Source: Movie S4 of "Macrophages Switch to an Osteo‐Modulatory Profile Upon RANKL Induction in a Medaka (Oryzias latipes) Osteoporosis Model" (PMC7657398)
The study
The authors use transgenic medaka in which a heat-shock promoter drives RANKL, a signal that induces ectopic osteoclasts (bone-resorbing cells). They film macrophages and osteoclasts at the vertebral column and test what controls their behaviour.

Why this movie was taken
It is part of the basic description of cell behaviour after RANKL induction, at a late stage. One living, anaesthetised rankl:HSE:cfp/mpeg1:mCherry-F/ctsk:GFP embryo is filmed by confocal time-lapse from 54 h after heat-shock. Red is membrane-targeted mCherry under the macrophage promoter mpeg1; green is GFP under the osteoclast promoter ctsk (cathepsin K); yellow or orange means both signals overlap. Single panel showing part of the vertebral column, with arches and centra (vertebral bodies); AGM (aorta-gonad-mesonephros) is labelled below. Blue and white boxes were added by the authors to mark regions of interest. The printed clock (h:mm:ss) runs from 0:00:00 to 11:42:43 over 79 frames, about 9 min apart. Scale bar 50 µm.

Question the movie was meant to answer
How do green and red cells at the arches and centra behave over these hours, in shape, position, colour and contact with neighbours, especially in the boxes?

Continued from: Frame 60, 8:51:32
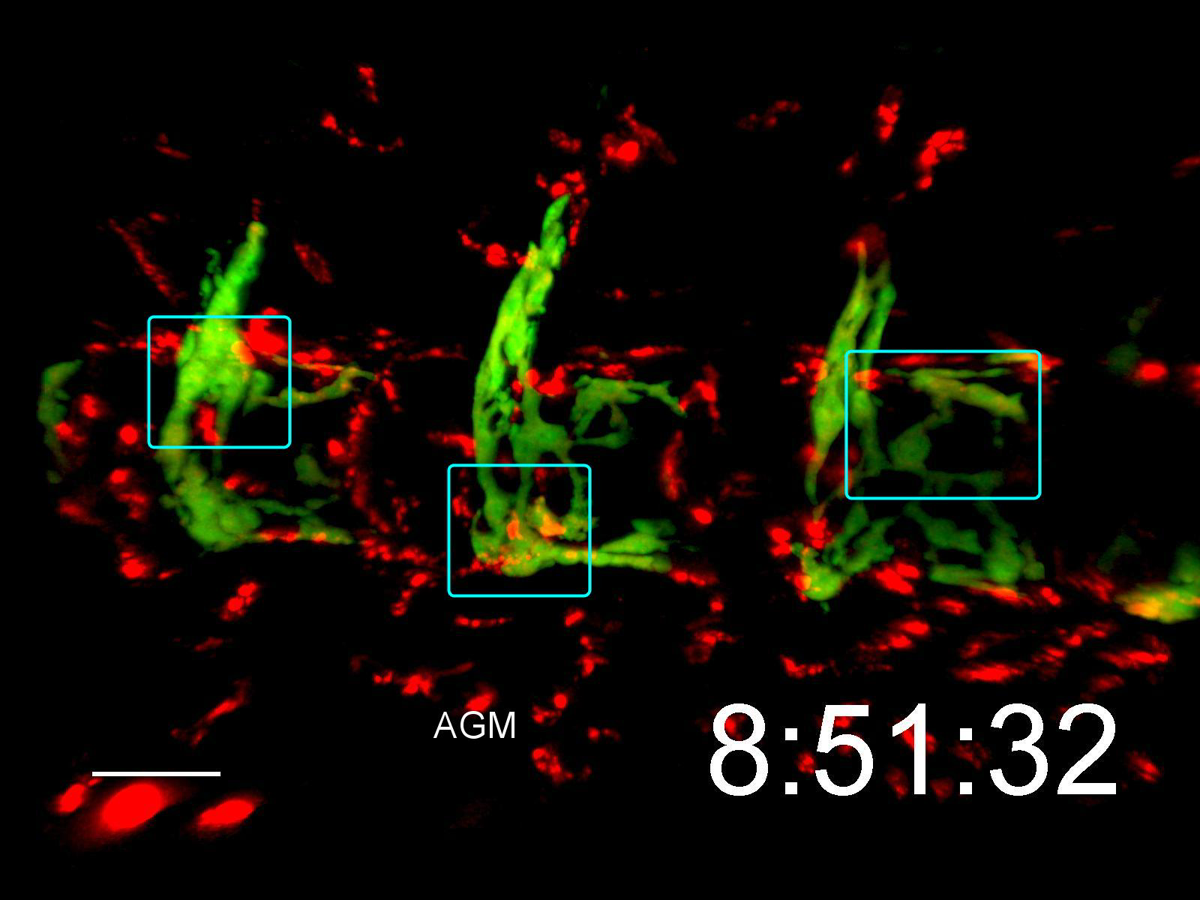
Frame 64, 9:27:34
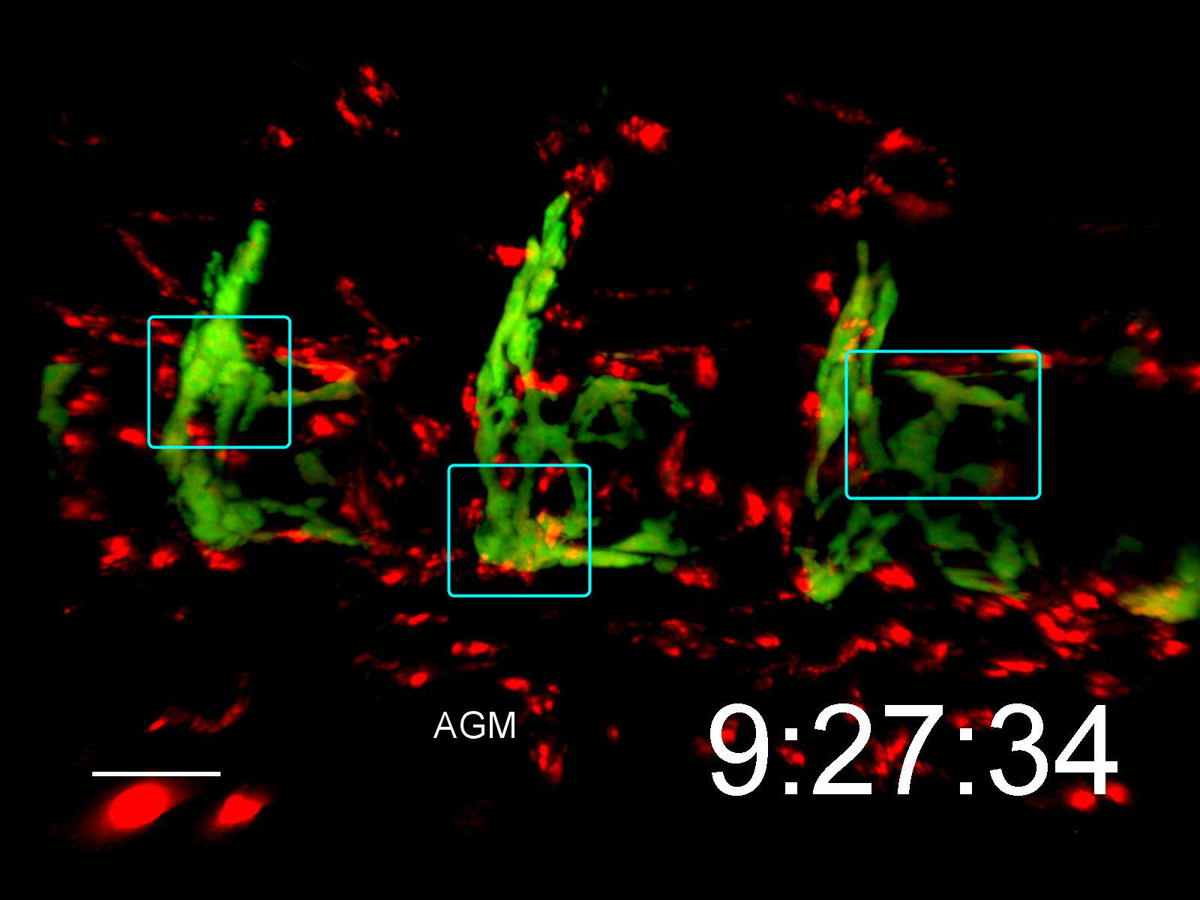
The osteoclasts keep reshaping in place while macrophages make several short visits. In the right box, the cell between the two strands broadens, turning its thin neck to the upper osteoclast into a thick, mostly ctsk-only bridge. This looks like spreading along the bone, though fusion cannot be judged. A macrophage appears beneath the upper strand at 9:00, blurs and is gone by 9:18, and the strand stays intact.

At the left box, a large macrophage advances over the osteoclasts at 9:00, briefly giving double signal, then has moved off by 9:09, apparently toward the centrum process. The patch vanishes with it, so this was stacking.

At the base of the second arch, the compact double-positive body becomes speckled but persists beside the arch-side cell's foot and the ventral osteoclast, keeping uptake plausible. A second rounded double-positive profile, on the arch strand, is prominent only at 9:00–9:18, so some overlap there is transient, and the uptake reading needs caution. The osteoclast strands around them spread until the gaps between them narrow. On the second centrum, the upper osteoclast and the arch-side arm keep their loop at the dorsal edge, leaving the centre of the cleared area open.

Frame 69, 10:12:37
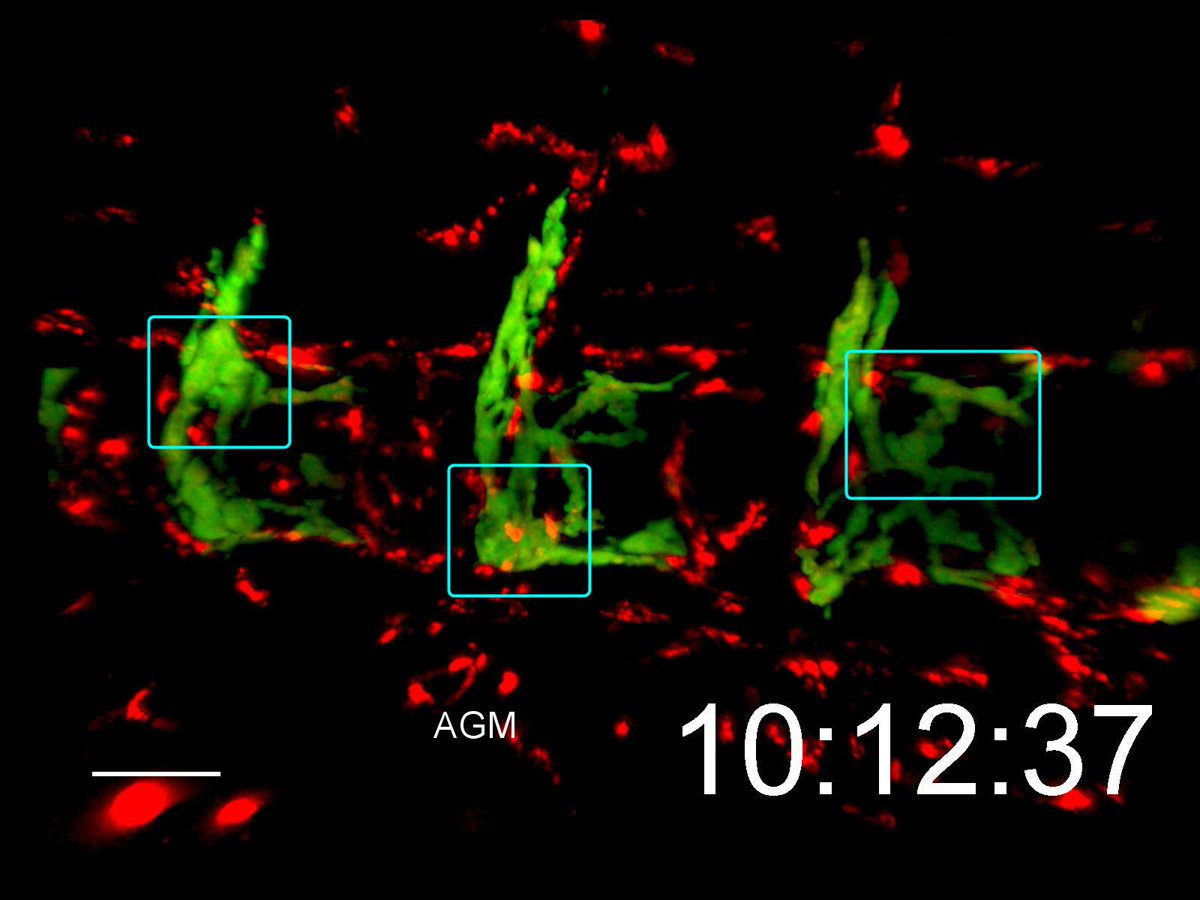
The osteoclasts hold their places while rebuilding their edges, and macrophages still probe them without dislodging them. In the right box, a blurred macrophage sharpens beneath the upper strand by 9:45, sits against it at 9:54 and is gone by 10:03, so it probably moved through depth. The strand survives without gaining lasting mpeg1 signal, another contact without conversion or removal. The bridge there narrows and becomes irregular, so spreading is reversible.

Below the third arch, the neighbouring osteoclast opens into a loop with a fuller far end, and the rounded cell keeps a small ventral spike. A macrophage stays close beside it without evident damage.

At the base of the second arch, a macrophage stretches between the strands around 9:54; by 10:12 compact double-positive bodies lie over the ventral osteoclast. Recurring signal here keeps uptake plausible, but this fresh visit means stacking could be renewing it. The strands there continue to merge in outline into one broad sheet, by spreading or possibly fusion. On the second centrum, the upper osteoclast's loop opens into separate processes, and the centre of the cleared area remains empty.

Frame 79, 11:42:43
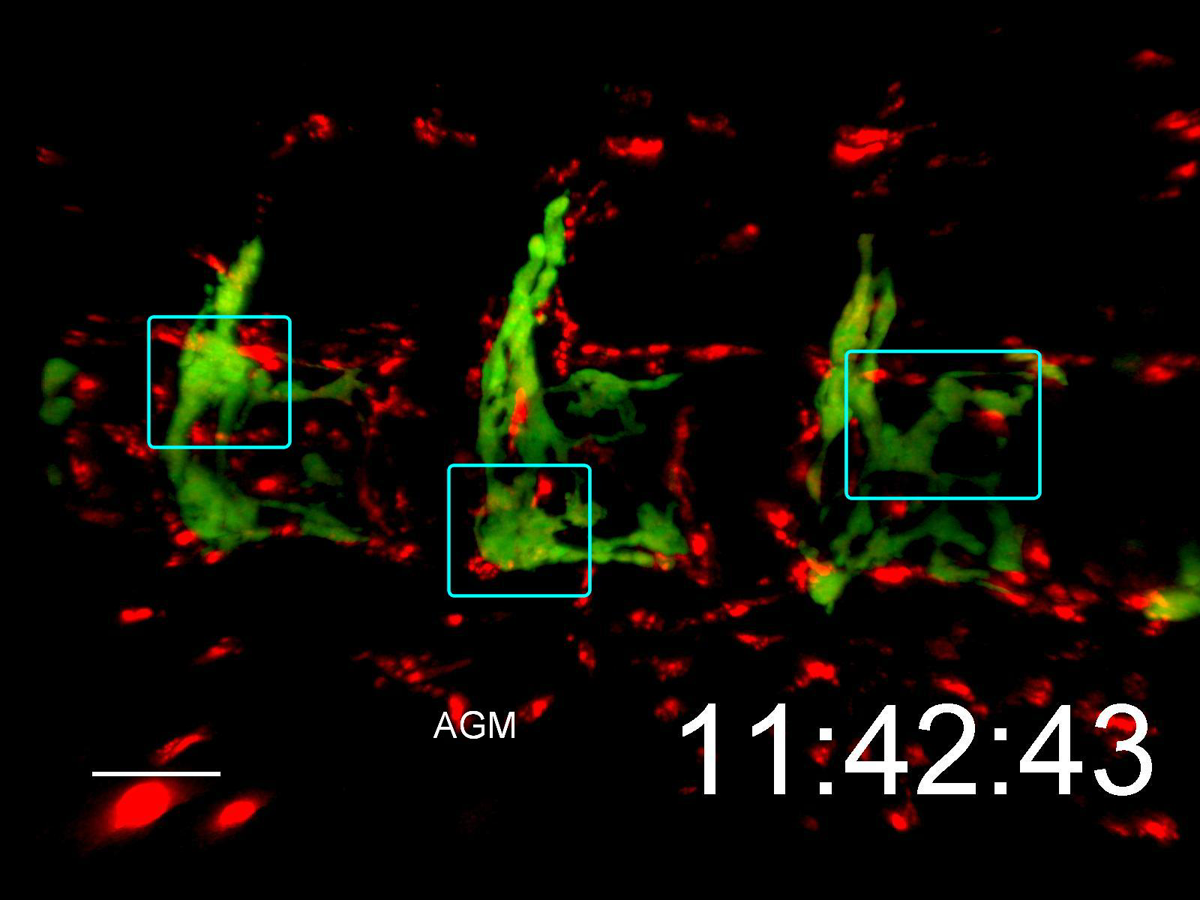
Osteoclasts end the film as they began, fixed to bone but redistributing their processes. In the right box, the lower cell thickens its bridge into a broad V by 10:57, while its arm along the centrum thins to a thread by 11:42. This exchange suggests cytoskeletal redistribution, though fusion with the upper cell cannot be judged. The upper cell extends a short ventral process from 10:39, and a macrophage sits against it at 11:42.

At the base of the second arch, the compact double-positive bodies break into finer speckles by 11:15 and are faint by 11:42, while the ventral osteoclast stays broad and intact. Degradation of engulfed material or dispersal of stacked macrophages could explain this; stable conversion to osteoclasts is less likely. At the left box, a macrophage remains on the osteoclasts for about an hour without clear conversion.

On the second centrum, the arch-side osteoclast loses its long neck: it fades and thins at about 11:33 and appears broken by 11:42, leaving the foot apart from the body. Its arm toward the upper osteoclast thins and beads, then looks continuous again. Osteoclast edges cover at most about a quarter of the area once occupied by the collapsed mass, so repair is slight, and that collapse remains the only apparent loss of a whole osteoclast.

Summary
In this system, RANKL drives macrophage-lineage cells to become osteoclasts. By 54 h after heat-shock, ctsk-positive osteoclasts already line the arches and centra, many still carrying mpeg1. They stay on bone for the whole film while extending, retracting and redistributing processes, probably by actin remodelling: a right-box process retracts by 5:15 and regrows by 6:27. New osteoclasts also appear to form in place: three stationary mpeg1-rich cells, one beside the third arch (from 1:39) and two on the ventral side of the third centrum (mainly 3:09 to 4:57), gain lasting ctsk signal while mpeg1 falls. Free macrophages keep moving; many contacts end within 10 to 20 minutes, some last over an hour, and most leave no damage or lasting ctsk gain. Between about 3:36 and 5:06, an osteoclast mass on the second centrum apparently collapses, its ctsk-positive fragments enclosed by macrophages that then disperse, which fits efferocytosis. Neighbouring osteoclasts later spread over the dorsal edge of the gap, but its centre is still empty at 11:42. At the base of the second arch, double-positive bodies come and go, most clearly from 8:33, suggesting uptake or stacking. From start to end, osteoclasts shift from mixed signal toward ctsk dominance, and arch cell outlines become smoother and less separate.

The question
Partly answered. Arch osteoclasts stay elongated and anchored, while centrum osteoclasts are flatter and branched (0:00:00 to 11:42:43). Macrophages patrol, lodge between them or settle briefly on them. The white box shows the clearest interaction: macrophages enter at 3:27, fragments appear at 3:36, lie within their cluster at 4:03 to 4:12 and fade, and one ctsk-carrying macrophage remains to 5:06. The right box shows a shift toward ctsk and process remodelling; the lower second-arch box shows transient double signal and strands merging in outline. The three stationary cells below and beside the right box make differentiation in place likely. Stacking in depth, 9-minute intervals and the absence of bone, nuclear or death markers leave fusion, engulfment and resorption unproven.

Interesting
First, single cells pass from mpeg1-rich to ctsk-dominant without moving, and established osteoclasts keep losing mpeg1 afterwards: signal falls by about two-thirds on the second arch and three-quarters in the right box while ctsk stays level. A macrophage resident on the second centrum dims by under a third between 1:48 and the end, so bleaching alone is an unlikely cause. Switching off macrophage identity with reporter turnover fits best; confidence is fairly high for the shift, moderate for the cause. Photoconvertible lineage tracing and mpeg1 transcript imaging would test it.

Second, macrophages crowd one failing osteoclast yet leave contacted neighbours intact. The study's film from 30 h shows a similar sequence on a neural arch, with ctsk-positive cells fragmenting among gathered macrophages, and the authors call it phagocytosis of apoptotic osteoclasts. Small rounded fragments with macrophage influx match dying osteoclasts in mouse bone rather than fission (PMC7938889). A local "eat-me" signal could select the target. Confidence is moderate for clearance and low for the trigger: the osteoclast's edge was ragged before macrophages entered, but they arrived before fragments did. Annexin V imaging, laser-killing single osteoclasts and macrophage depletion would separate these.

Third, arch osteoclasts seem to merge into smoother sheets, and the base of the second arch becomes a broad mass by 11:42:43. This could be fusion or only spreading and tighter contact; confidence is low. Mosaic membrane labels with nuclear markers, and loss of the fusion gene dc-stamp, would distinguish them.

